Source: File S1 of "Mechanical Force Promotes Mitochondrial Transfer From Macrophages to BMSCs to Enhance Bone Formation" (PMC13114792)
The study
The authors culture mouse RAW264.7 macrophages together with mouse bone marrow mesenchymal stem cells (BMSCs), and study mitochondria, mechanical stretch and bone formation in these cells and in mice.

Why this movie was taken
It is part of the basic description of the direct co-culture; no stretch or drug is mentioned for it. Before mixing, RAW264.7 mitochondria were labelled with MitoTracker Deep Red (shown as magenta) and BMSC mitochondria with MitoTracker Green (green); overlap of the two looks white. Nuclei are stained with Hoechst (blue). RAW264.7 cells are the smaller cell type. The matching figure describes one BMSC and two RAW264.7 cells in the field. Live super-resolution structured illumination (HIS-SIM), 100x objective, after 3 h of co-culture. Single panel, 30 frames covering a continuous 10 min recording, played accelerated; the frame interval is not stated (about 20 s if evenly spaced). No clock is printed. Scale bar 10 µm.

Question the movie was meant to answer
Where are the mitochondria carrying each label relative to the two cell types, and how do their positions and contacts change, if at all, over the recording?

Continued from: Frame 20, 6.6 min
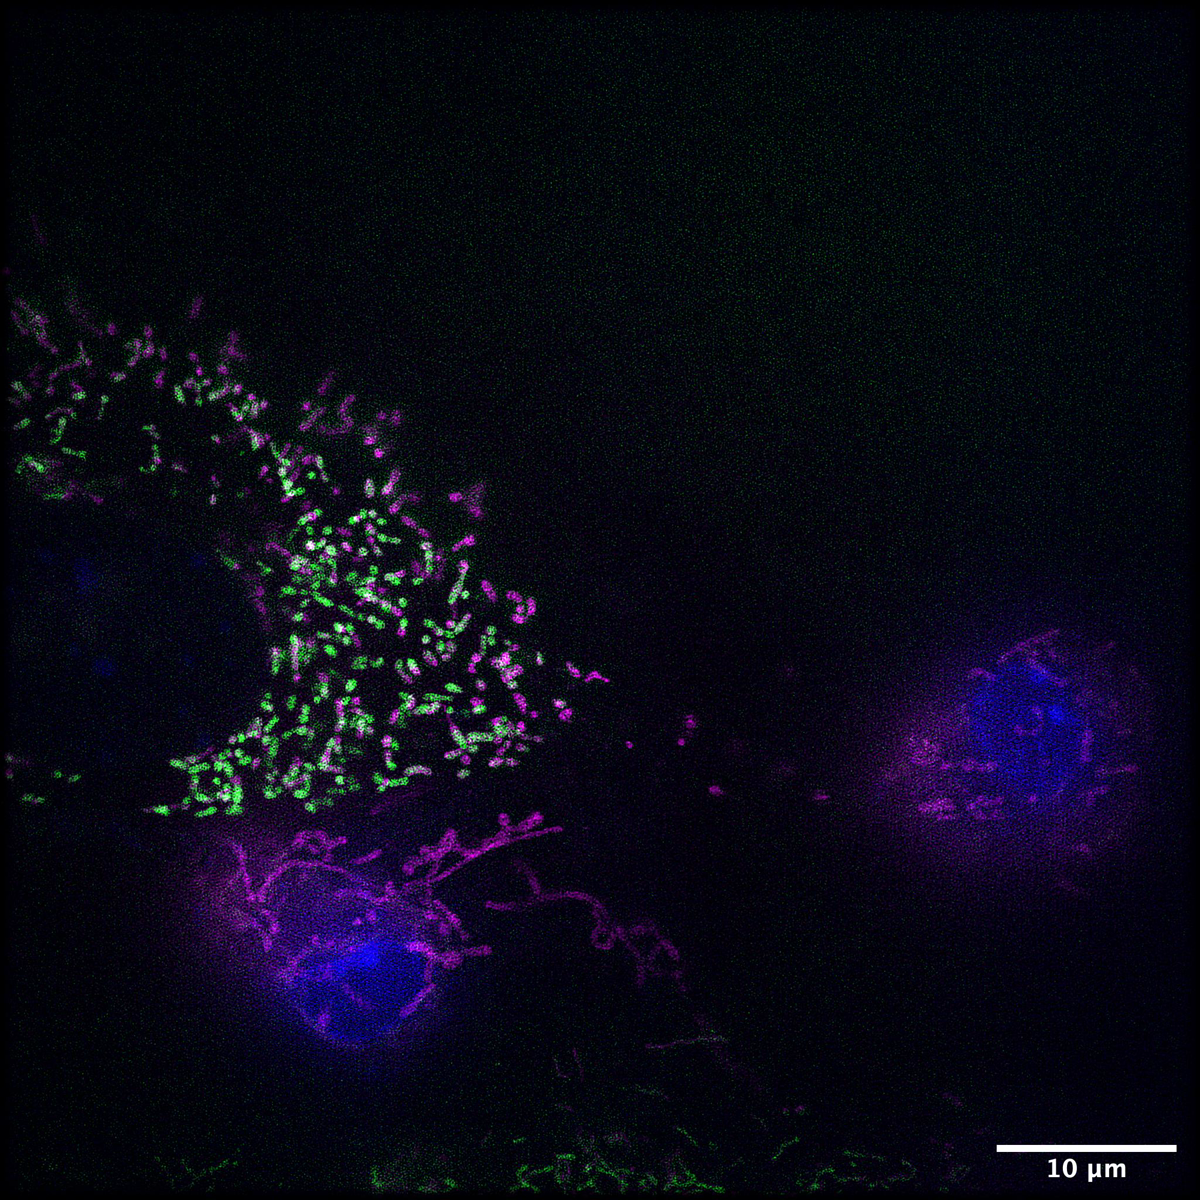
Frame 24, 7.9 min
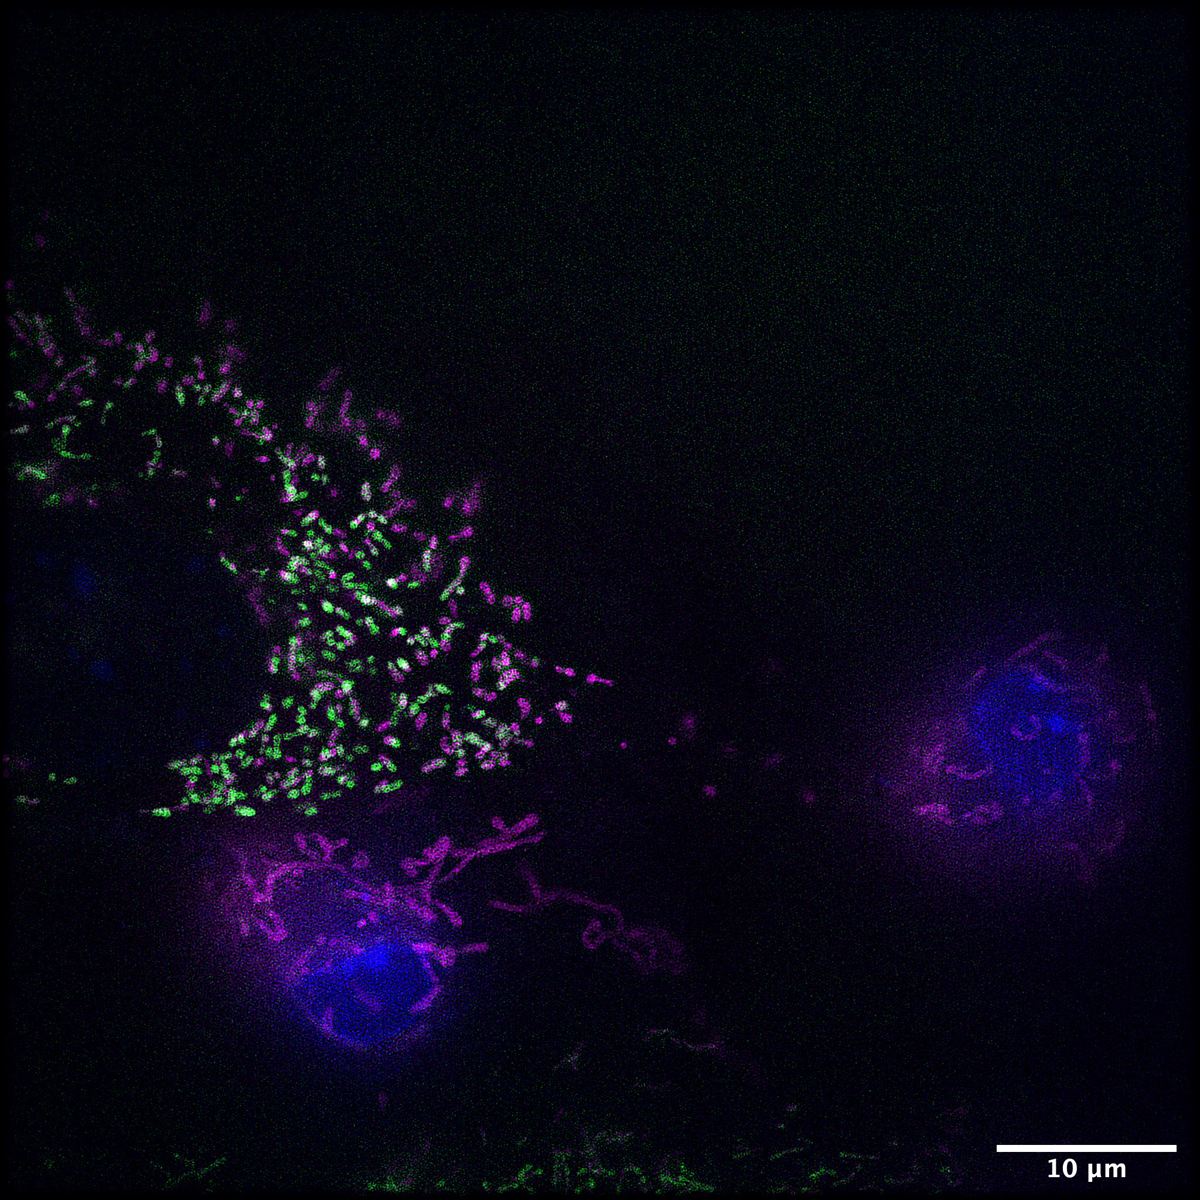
The nearer macrophage pulls back the thin tubule it had just pushed past its neighbour. By 6.9 min that end has withdrawn about 1 µm, level with the thicker outer tip. At 7.2 min it hooks slightly, and by 7.6 min it lies straight again without regaining its reach. Such reversal suits opposing motors, or membrane tension once a motor lets go, and means the earlier extension was a brief probe rather than a step toward the BMSC. The inner branch of the same tubule has shrunk to a knob about 3.5 µm from the BMSC's mitochondria. The other long tubule opens its outer ring at 6.9 min while keeping the inner one, then gathers its outer part into new coils by 7.9 min, perhaps as tension there drops.

In the BMSC, the outermost Deep Red piece goes from a kinked rod to a swollen body with a thin tail pointing into the gap, without moving much further out. The tail could be membrane drawn out by a motor. The pieces in the gap shift only slightly, neither macrophage gains obvious Green, and no mitochondrion visibly changes cell.

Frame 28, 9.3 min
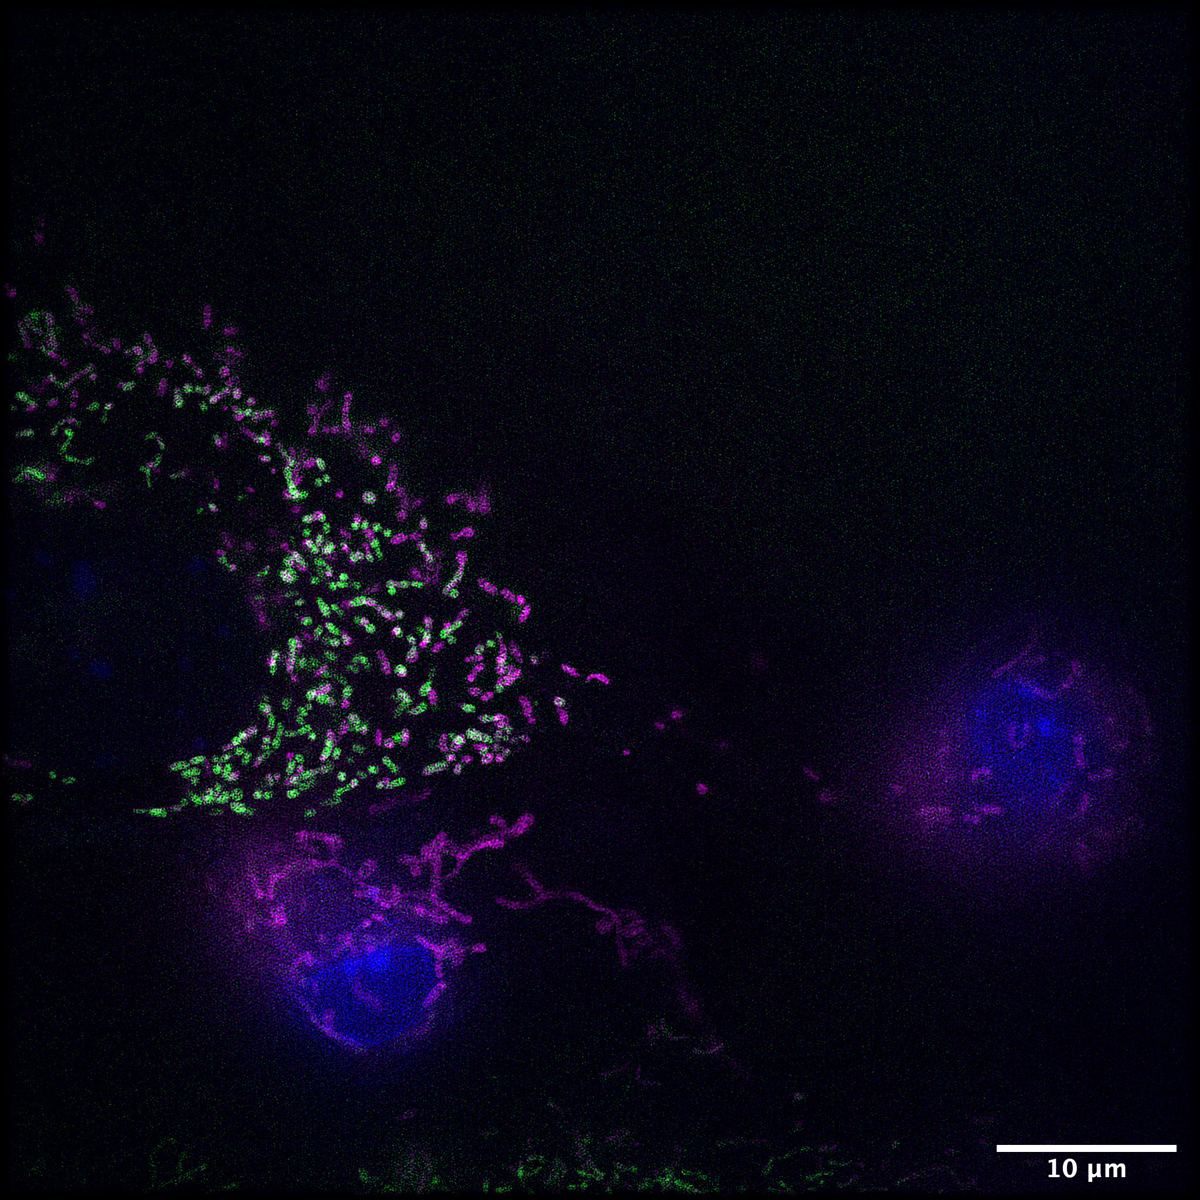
The nearer macrophage lengthens its other long tubule again, away from the upper BMSC. The outer coils persist through 8.6 min; by 9.0 min about 3 µm of Deep Red strand runs on beyond them and meets the faint distal strand that was already there, so that by 9.3 min a nearly continuous line reaches about 7 µm from the coils. Uncoiling under motor pull could explain the new stretch, which regains ground the tubule held at the start; a change of focus is also possible. The line passes the end of a double-labelled mitochondrion from the lower cell region, overlapping it in projection, as the faint strand has since 5.2 min. No Green visibly spreads along the strand, and apposition in projection does not show contact or transfer. The thin tubule beside the outer tip nearest the BMSC shortens by about 2 µm and largely merges into its neighbour's outline, so the probe is fully withdrawn.

In the BMSC, the outermost piece loses its tail by 8.6 min and becomes a bent rod, so the tail was transient too. The two leading gap pieces, paired since the start, each shift about 1 µm toward the BMSC without reaching its network. Neither macrophage gains obvious Green.

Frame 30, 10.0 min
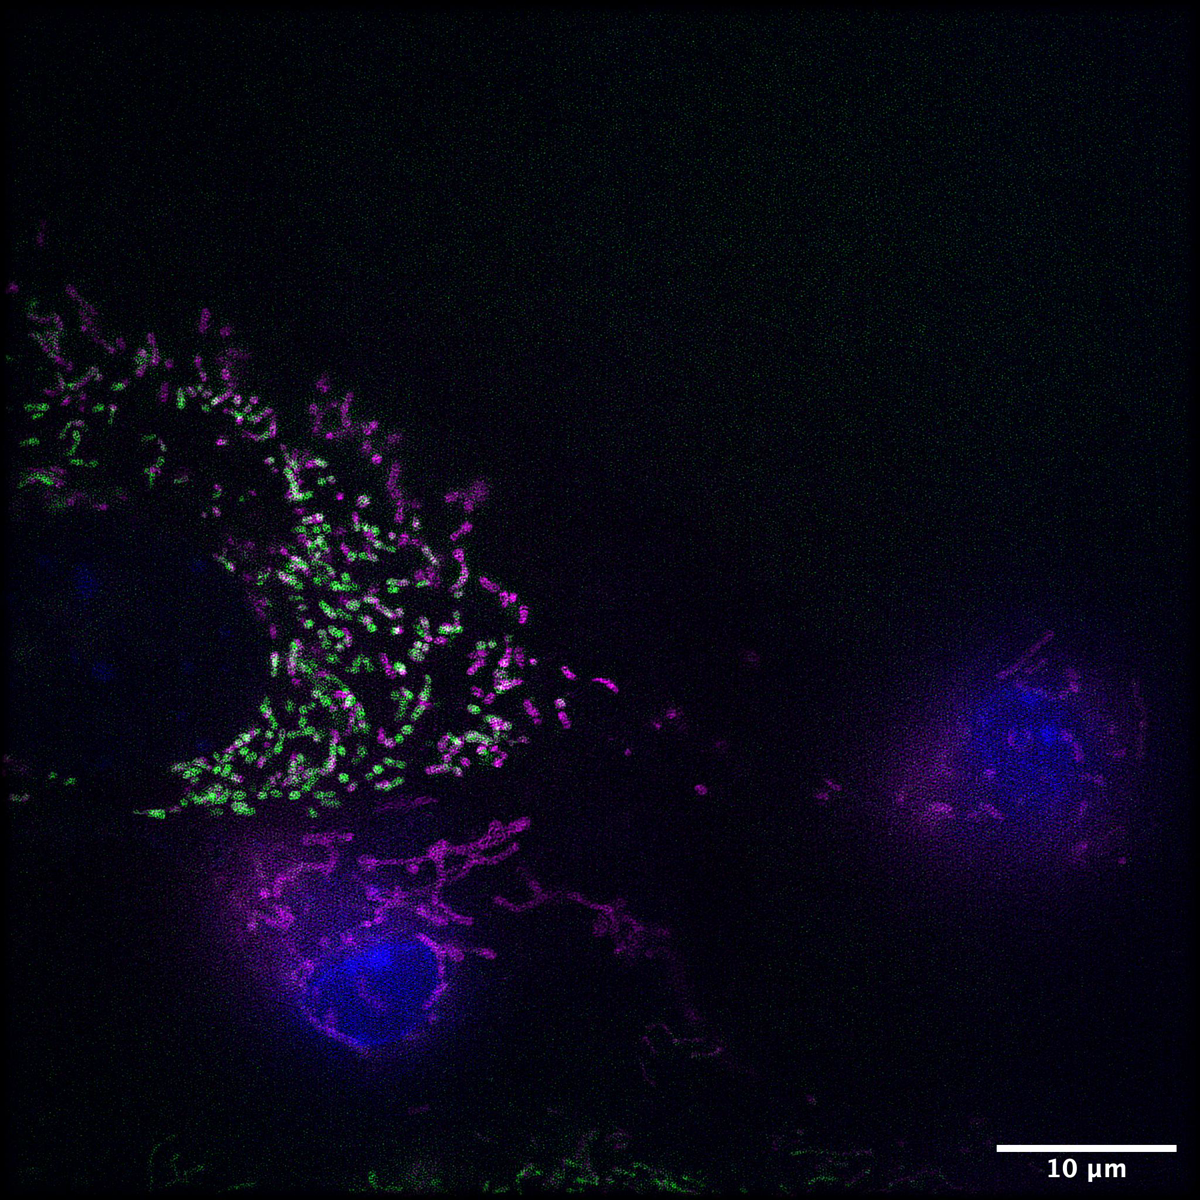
The nearer macrophage ends the recording still reshaping its own network. From the base of the tubule nearest the BMSC, a Deep Red line about 4.5 µm long now runs back along the cell's upper side. At 9.7 min its branch was about 3 µm shorter, so it either shot out under motor pull in 20 s or linked up with a small rounded piece that already lay there. The thin tubule swings clear of its neighbour again as a parallel line, so at 9.3 min it had probably only been pressed against it, not fused. The other long tubule's extension dims near the coils but still runs to the double-labelled mitochondrion of the lower region, an apposition in projection that remains unproven as contact.

In the BMSC, short rods re-align locally, and the outermost piece drifts outward by under 1 µm; the gap pieces barely move. Over ten minutes, the macrophage branch that began about 0.5 µm from the BMSC's mitochondria has backed off to about 3.5 µm. Mitochondria remodel and make close approaches, but none visibly changes cell and no obvious Green appears in either macrophage. The BMSC's double label therefore predates the recording, and its route, transfer or dye leakage, remains unresolved here.

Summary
The BMSC and the macrophages organise their mitochondria differently. The BMSC keeps many short, separate rods around its large nucleus; the RAW264.7 macrophages keep threadlike networks, and the nearer one sends long tubules outward, probably pulled along microtubules by motors. At 0.0 min, many BMSC rods already carry both MitoTracker labels, while the macrophages show only Deep Red clearly.

The nearer macrophage remodels throughout. The tubule nearest the BMSC puts out a brief branch at 1.4 min, then lines up with a new perinuclear strand by 4.8 min. That strand peels off from 5.2 min, slides past the tip at 6.2 min and withdraws by 6.9 min, so this was close apposition rather than lasting fusion. Its inner branch, the closest to the BMSC, shrinks back: about 0.5 µm from BMSC mitochondria until 1.7 min, about 2.5 µm at 3.8 min and 3.5 µm at the end. The second tubule forms a lasting ring and changing outer coils, and by 9.0 min extends about 3 µm to meet a faint strand already there. BMSC rods mostly jostle, align and separate. These events look like exploration and network remodelling within each cell.

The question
The movie answers this partly. It clearly places Green in the BMSC and in a lower region, probably another part of a BMSC or a second one. Deep Red lies in both macrophages, in the BMSC (alone or overlapping Green), faintly in the lower region and in the gap, all visible at 0.0 min and still so at 10.0 min. The nearer macrophage's closest approach to the upper BMSC loosens rather than tightens. In the lower region, a double-labelled mitochondrion meets, in projection, the faint strand beyond this macrophage's long tubule from about 5.2 min to the end. No mitochondrion visibly changes cell, and no obvious Green appears in macrophages; a trace there, at most about a tenth to a sixth as bright as their Deep Red, does not grow and could be bleed-through. Green dims by about half and Deep Red by about a quarter during imaging, so weak Green transfer could be missed and late gains in relative Deep Red mean little. The double label predates recording; transfer, reported from macrophages to MSCs with these dyes (PMC9896036), or dye leakage, shown elsewhere for Deep Red and Green (PMC13030966), could explain it. Contacts are unproven without a membrane label.

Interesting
1. The BMSC's Deep Red-rich mitochondria gather at its outer margin, including far from the nearer macrophage: at 0.0 min Deep Red makes up about a third of the mitochondrial signal beside the nucleus and two thirds at the edge. They could be recent arrivals, or resident mitochondria that took up leaked dye more strongly, for instance through higher membrane potential. The pattern is clear, its cause open. Genetically tagged macrophage mitochondria and a conditioned-medium control would separate these.

2. Deep Red pieces in the gap move in different ways. Over 10 min, a pair drifts about 3 µm toward the BMSC and a third about 2 µm. One nearest the far macrophage appears to shuttle, about 3.5 µm toward the BMSC by 3.8 min and about 4 µm back by 6.9 min. They could ride in thin protrusions, the shuttling one on opposing motors, or be vesicles. I am fairly sure of the drift, less of the shuttle, since identities could switch. Faster imaging with membrane and actin labels would test it.

3. BMSC mitochondria are fragmented throughout. This could be their normal state, a co-culture response or dye and light stress. The shape is certain, the reason a guess. BMSCs imaged alone, at lower light, and with fission inhibited would help.

